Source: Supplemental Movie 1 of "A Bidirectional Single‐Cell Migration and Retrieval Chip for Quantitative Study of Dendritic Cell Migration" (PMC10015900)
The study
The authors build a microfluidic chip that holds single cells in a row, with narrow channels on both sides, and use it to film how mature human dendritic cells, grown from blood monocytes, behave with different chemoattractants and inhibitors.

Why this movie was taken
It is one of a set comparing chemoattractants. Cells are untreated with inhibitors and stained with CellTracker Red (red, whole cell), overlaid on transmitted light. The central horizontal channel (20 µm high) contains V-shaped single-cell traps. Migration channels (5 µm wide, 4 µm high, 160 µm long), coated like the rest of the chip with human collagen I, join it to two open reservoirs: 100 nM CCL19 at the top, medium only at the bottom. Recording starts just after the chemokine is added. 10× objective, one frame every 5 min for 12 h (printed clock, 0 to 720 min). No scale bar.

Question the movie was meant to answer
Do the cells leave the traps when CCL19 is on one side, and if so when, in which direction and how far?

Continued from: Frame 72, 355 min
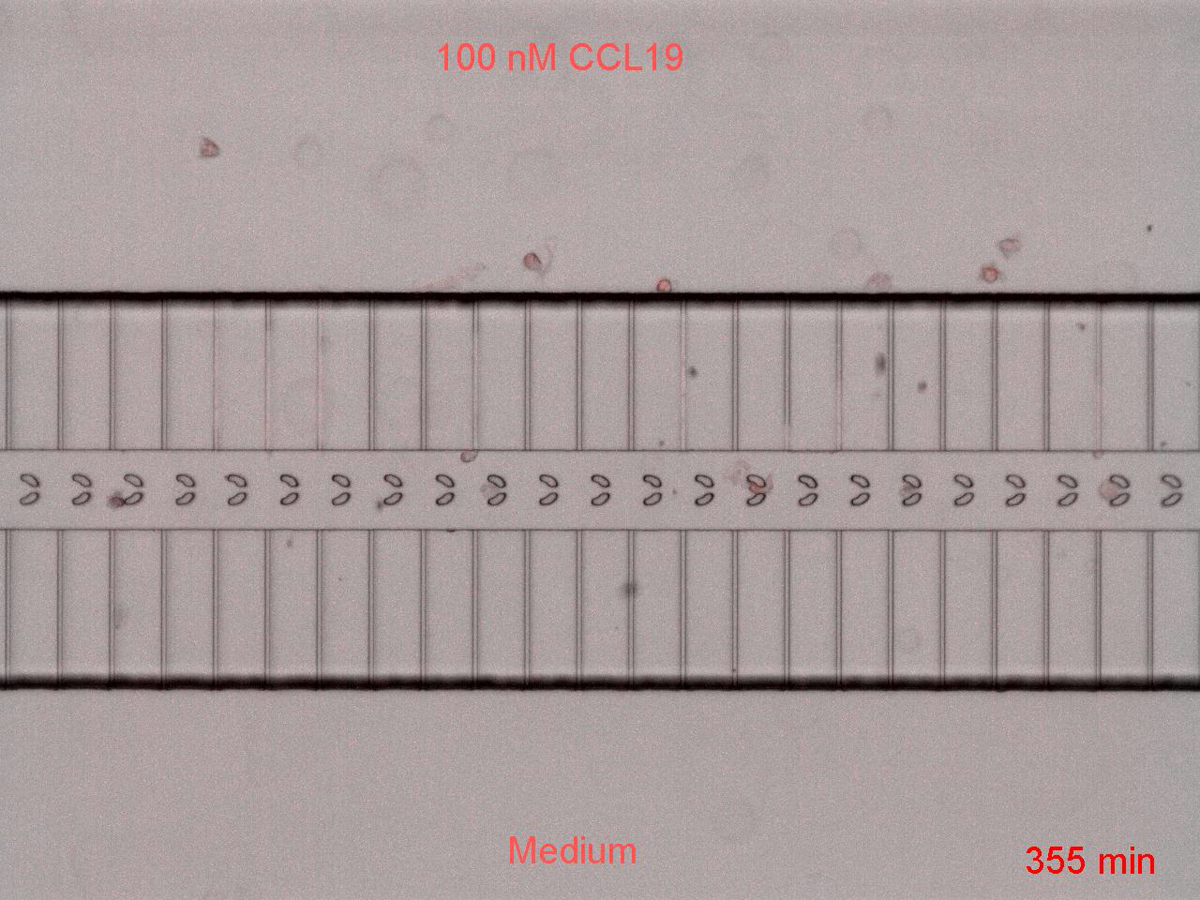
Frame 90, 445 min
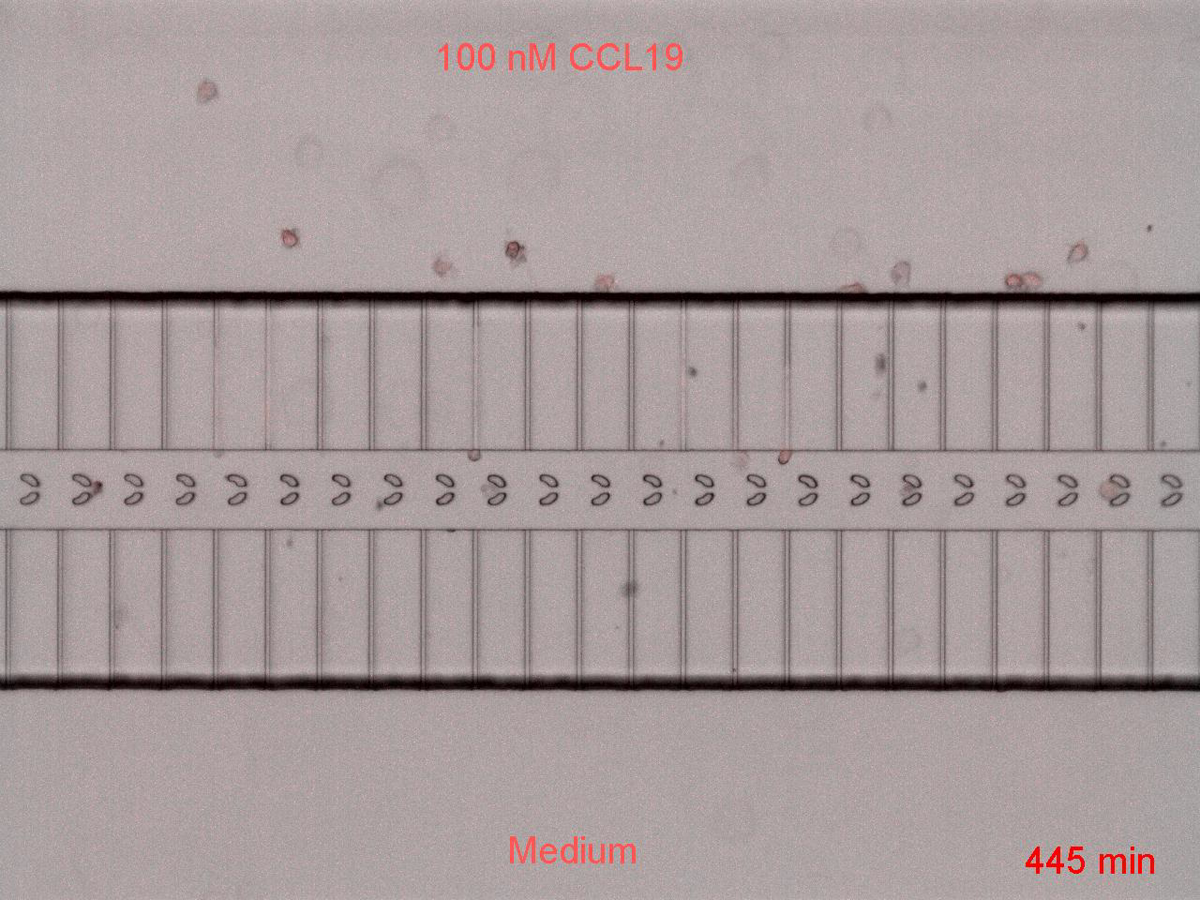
The late dendritic cells still carry their crossings through to the CCL19 reservoir, so the cue and the contractile machinery evidently last beyond 7 h. The far-end cell that changed mouths is the fastest yet: its rear covers the 160 µm between about 360 and 390 min, near 5 µm/min, and it is compact outside by 400 min. The long-stalled round cell exits by about 410 min and moves off into the reservoir by 445 min. The mid-row cell that crept along the wall draws in its last bulge by about 375 min and exits by about 425 min. All three were slow to enter but quick once inside. This is not universal: two other cells fill their channels from end to end and scarcely move.

The mid-row cell that had retracted tries again: it elongates toward the CCL19 side from 370 min and holds a rounded body at a mouth by 430 min, probably with its nucleus still outside. A second stays stalled at another mouth throughout.

Outside, one cell goes deeper and then turns back, while three near the far end gather, touch and partly separate. These differing paths favour unguided motility over uniform drift. A few cells stay trapped; none enters the medium side.

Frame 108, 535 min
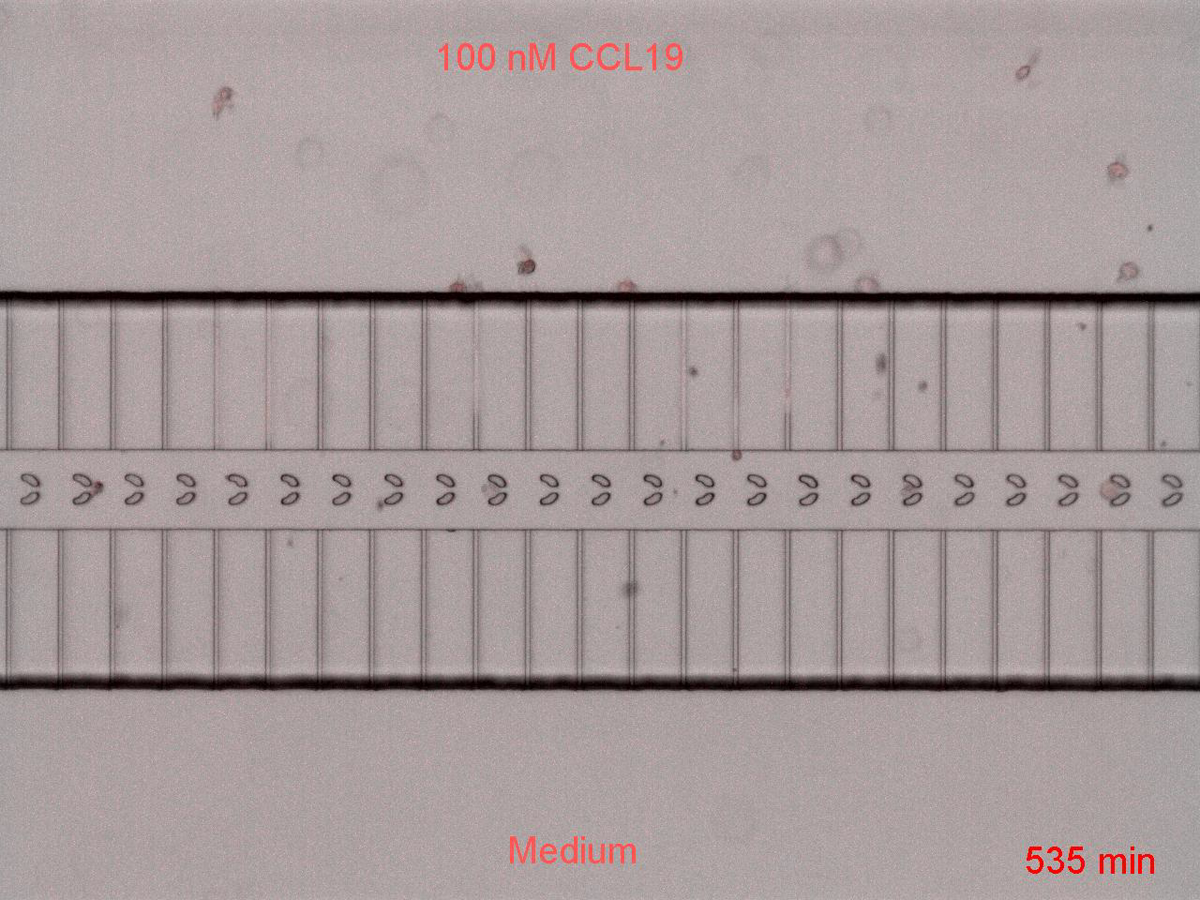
The last dendritic cells waiting at CCL19-side mouths now get their bodies inside, so even long stalls can be overcome. One rounded body disappears into its channel by about 490 min and a second, mid-row, thins and goes in by about 505 min, after at least an hour outside with label already reaching ahead. Probably the nucleus was the slow step, released as the rear contracted. A faint neighbour also reaches a mouth and has only a small bulge left outside by 535 min.

Travel inside is slow for both: the emptied stretches put both rears only about 40 µm in, roughly 1 µm/min, against 3 to 5 µm/min for the quickest earlier cells. Weaker contractility, nuclear drag or a flatter gradient could explain the difference.

In the reservoir, the touching pair moves about 80 µm outward by 460 min and then diverges, while other cells go back to the wall, consistent with unguided motility. A few cells stay trapped, and none enters the medium side.

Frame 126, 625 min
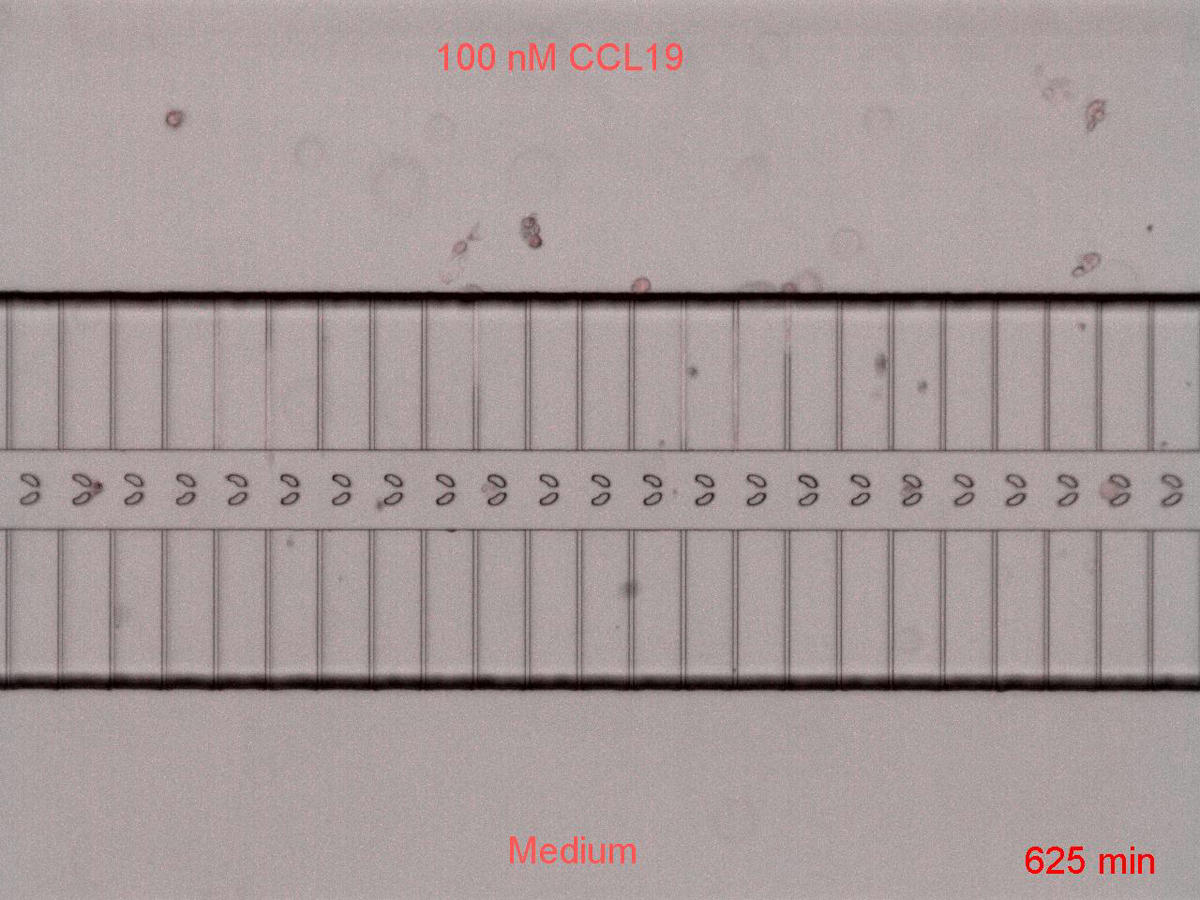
The last dendritic cell at a CCL19-side mouth finishes entering, and slow crawling through the channels replaces recruitment, while one cell begins to reverse. The small mid-row bulge flattens by about 580 min and is gone by 610 to 625 min, so drawing in even this rear remnant takes over an hour.

Two mid-row cells inside advance at different rates. As the emptied stretch lengthens, one rear moves roughly 60 to 70 µm in 90 min (about 0.7 µm/min), while the other gains perhaps 30 µm. Label and small bulges at their reservoir openings suggest emerging fronts, although wandering neighbours there make this uncertain. The slow pace probably reflects weak rear contraction, nuclear drag or a flattened gradient.

Nearer the early-entry end, a cell that had filled its channel for hours turns back: its front withdraws from the reservoir end after about 580 min, by roughly 40 µm at 625 min, and a small tip appears at the central-channel mouth from about 600 min. It therefore repolarises inside the channel.

In the reservoir, one cell rounds up and stays put after about 595 min, another stretches away from the wall, and a dense-looking cell gains contacting partners and moves outward with them. The mixed behaviour again argues against uniform drift. The few trapped cells stay put, and none enters the medium side.

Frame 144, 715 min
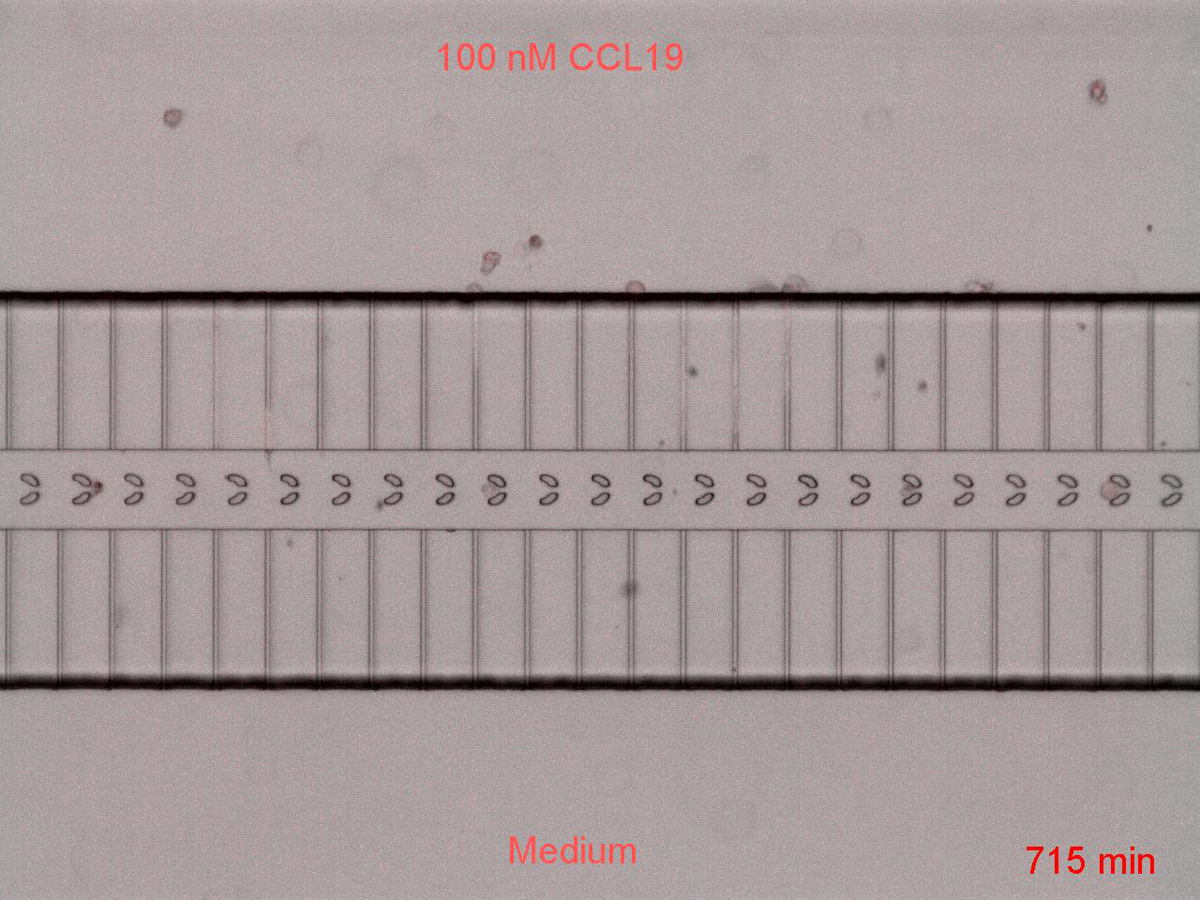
Late in the recording, dendritic-cell movement is no longer strictly one way, as two cells move backward inside CCL19-side channels. The cell whose front began to withdraw draws it back more than 100 µm from the reservoir end by 670 min, while its body comes out at the central-channel mouth. A small tip becomes a clear bulge at 670 min, spreads along the wall, extends toward the row by 700 min, then largely withdraws by 715 min as faint signal spreads up the channel again. The channel stays occupied throughout, so the same cell reversed inside rather than re-entering from the reservoir. A flattened gradient or reduced CCR7 responsiveness could allow such repolarisation.

One of the two slow mid-row cells also gives ground: its rear halts about 105 µm in near 640 to 655 min, then slips back about 40 µm by 715 min with label still at the reservoir opening. Its rear contraction may be relaxing, or its polarity weakening. The other rear keeps creeping forward, gaining about 20 µm.

In the reservoir, contacts form and break, one cell reaches the wall and crawls along it, and another stays round, all consistent with unguided motility. The remaining trapped cells stay put. None is seen in a medium-side channel, so net migration from the traps remains toward CCL19.

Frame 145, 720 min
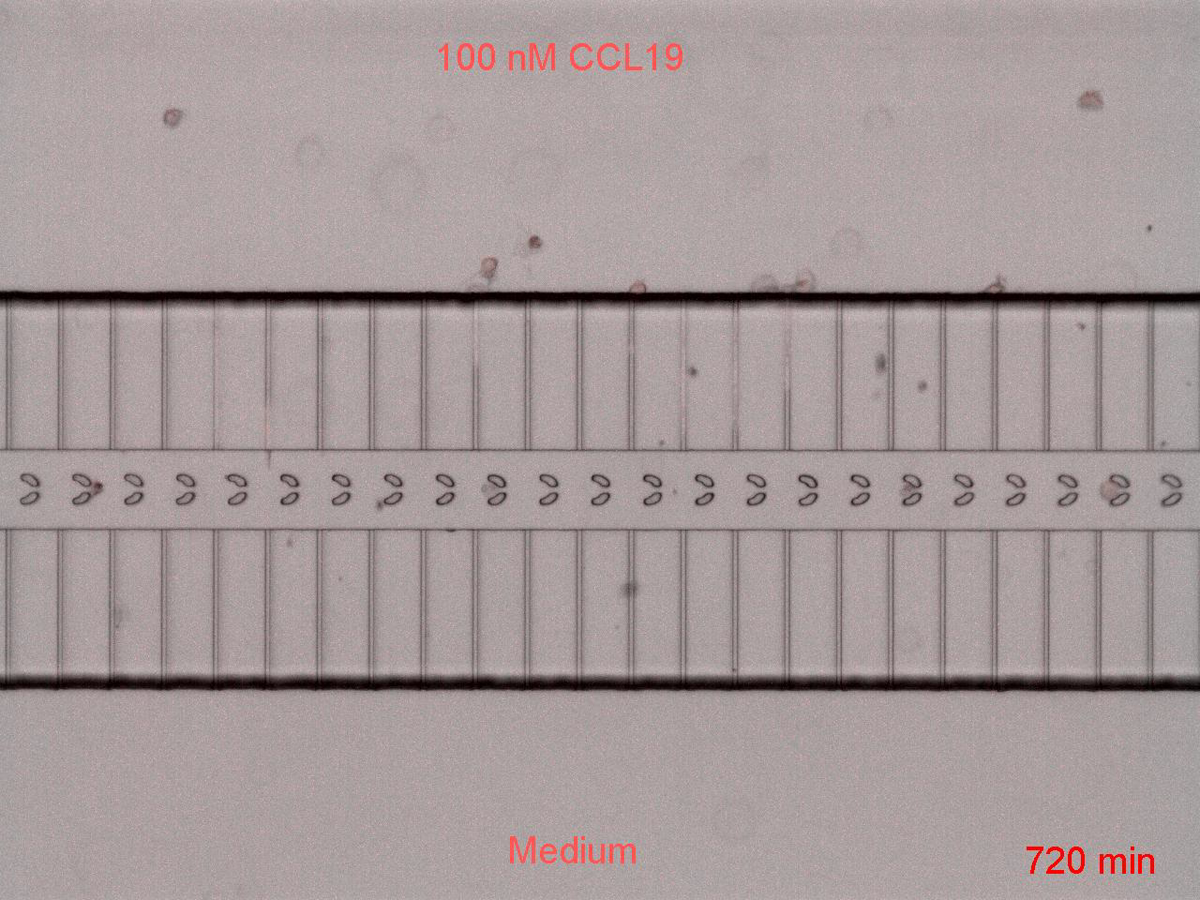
In these last 5 min the dendritic cells that reached the CCL19 reservoir keep reshaping and crawling without a shared direction, so they remain motile after 12 h but probably no longer follow a gradient. One far from the wall broadens into a fan, probably an actin-rich front, and shifts about 10 µm back toward the channels. A wall-bound cell slides roughly 15 µm along the wall and raises a thin protrusion, while another stays round and still.

Inside the channels little changes: the slow mid-row rears hold nearly the same positions, and the cell that pushed back into the central channel leaves only a small tip there, so its reversal has not become an escape.

The few trapped cells stay put, perhaps unresponsive or unhealthy. Over the recording, departures began within tens of minutes, the first exits came by about 150 min, and every observed crossing went toward CCL19. This strongly supports chemotaxis, although CCR7 itself was not tested here.

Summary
Mature dendritic cells normally sense CCL19 through CCR7, push actin-rich fronts toward it and use myosin II to bring body and nucleus through narrow spaces. Here they began unpolarised in or near the traps. By 10 min a few were exploring; by 25 min one was squeezing into a CCL19-side channel, and by 50 min about eight sat at mouths on that side. Whole bodies entered by 75 to 100 min, and the first rounded cells reached the reservoir at 135 to 150 min. A second wave emerged by about 265 min. Cells that had withdrawn retried at the same or a neighbouring mouth, mostly entering between about 350 and 375 min and exiting by about 425 min. Long-stalled cells entered by about 505 min, with the last remnant drawn in by 610 to 625 min. Several of these slow cells never finished. Outside, cells wandered and reversed, as expected if the gradient is lost there. One cell turned round inside its channel from about 580 min and bulged into the central channel without escaping, and another slipped back about 40 µm after 655 min. About four cells never left the traps or central channel.

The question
Yes, most cells leave, and this movie answers timing and direction clearly. Departures start within tens of minutes and continue for hours. Every channel entry from the traps is toward CCL19: cells occupy only those mouths at 50 min, emerge only in that reservoir by 265 min, and the medium-side channels remain unused at 720 min. About thirteen cells travel the full 160 µm, and some then go nearly 300 µm beyond, to the edge of the view (380 and 680 min); about six remain inside channels at the end. Mechanism is answered only partly. One-sided entry strongly supports chemotaxis. Companion recordings agree: with CCL21 on the opposite side, the frames inspected show cells emerging only there, and with C5a few cells get beyond the central channel. This movie itself has no uniform-chemokine control or CCR7 block, and cells leaving the view limit distance measurements.

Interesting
1. Entry and transit vary independently. Some cells waited an hour or more at mouths, one with a front already about 100 µm inside, or tried another mouth. Once bodies were in, rears took from about 30 min (5 µm/min) to almost 3 h, and two cells filled their channels for hours without leaving. Nuclear squeezing may limit entry. The delays are clear, the cause unproven. In mouse mature dendritic cells, blocking myosin II slows movement about 30% in channels of this width and height (PMC6474329). Nuclear labelling, lamin A/C changes, wider channels and myosin II inhibition would test it.

2. Guidance seems to weaken late. Two cells moved backward inside channels after about 580 and 655 min, and exiters wander. The gradient may flatten or CCR7 desensitise. I am moderately sure guidance is lost outside; the two reversals are clear, their cause is not. Tracking labelled CCL19, refreshing it and measuring surface CCR7 would separate these.

3. A few cells, including a dark granular one, stay in the central channel for 12 h. They could have low CCR7, be immature or be dying. Their persistence is clear, the reason a guess. Viability dye and CCR7 and CD83 staining after retrieval would help.

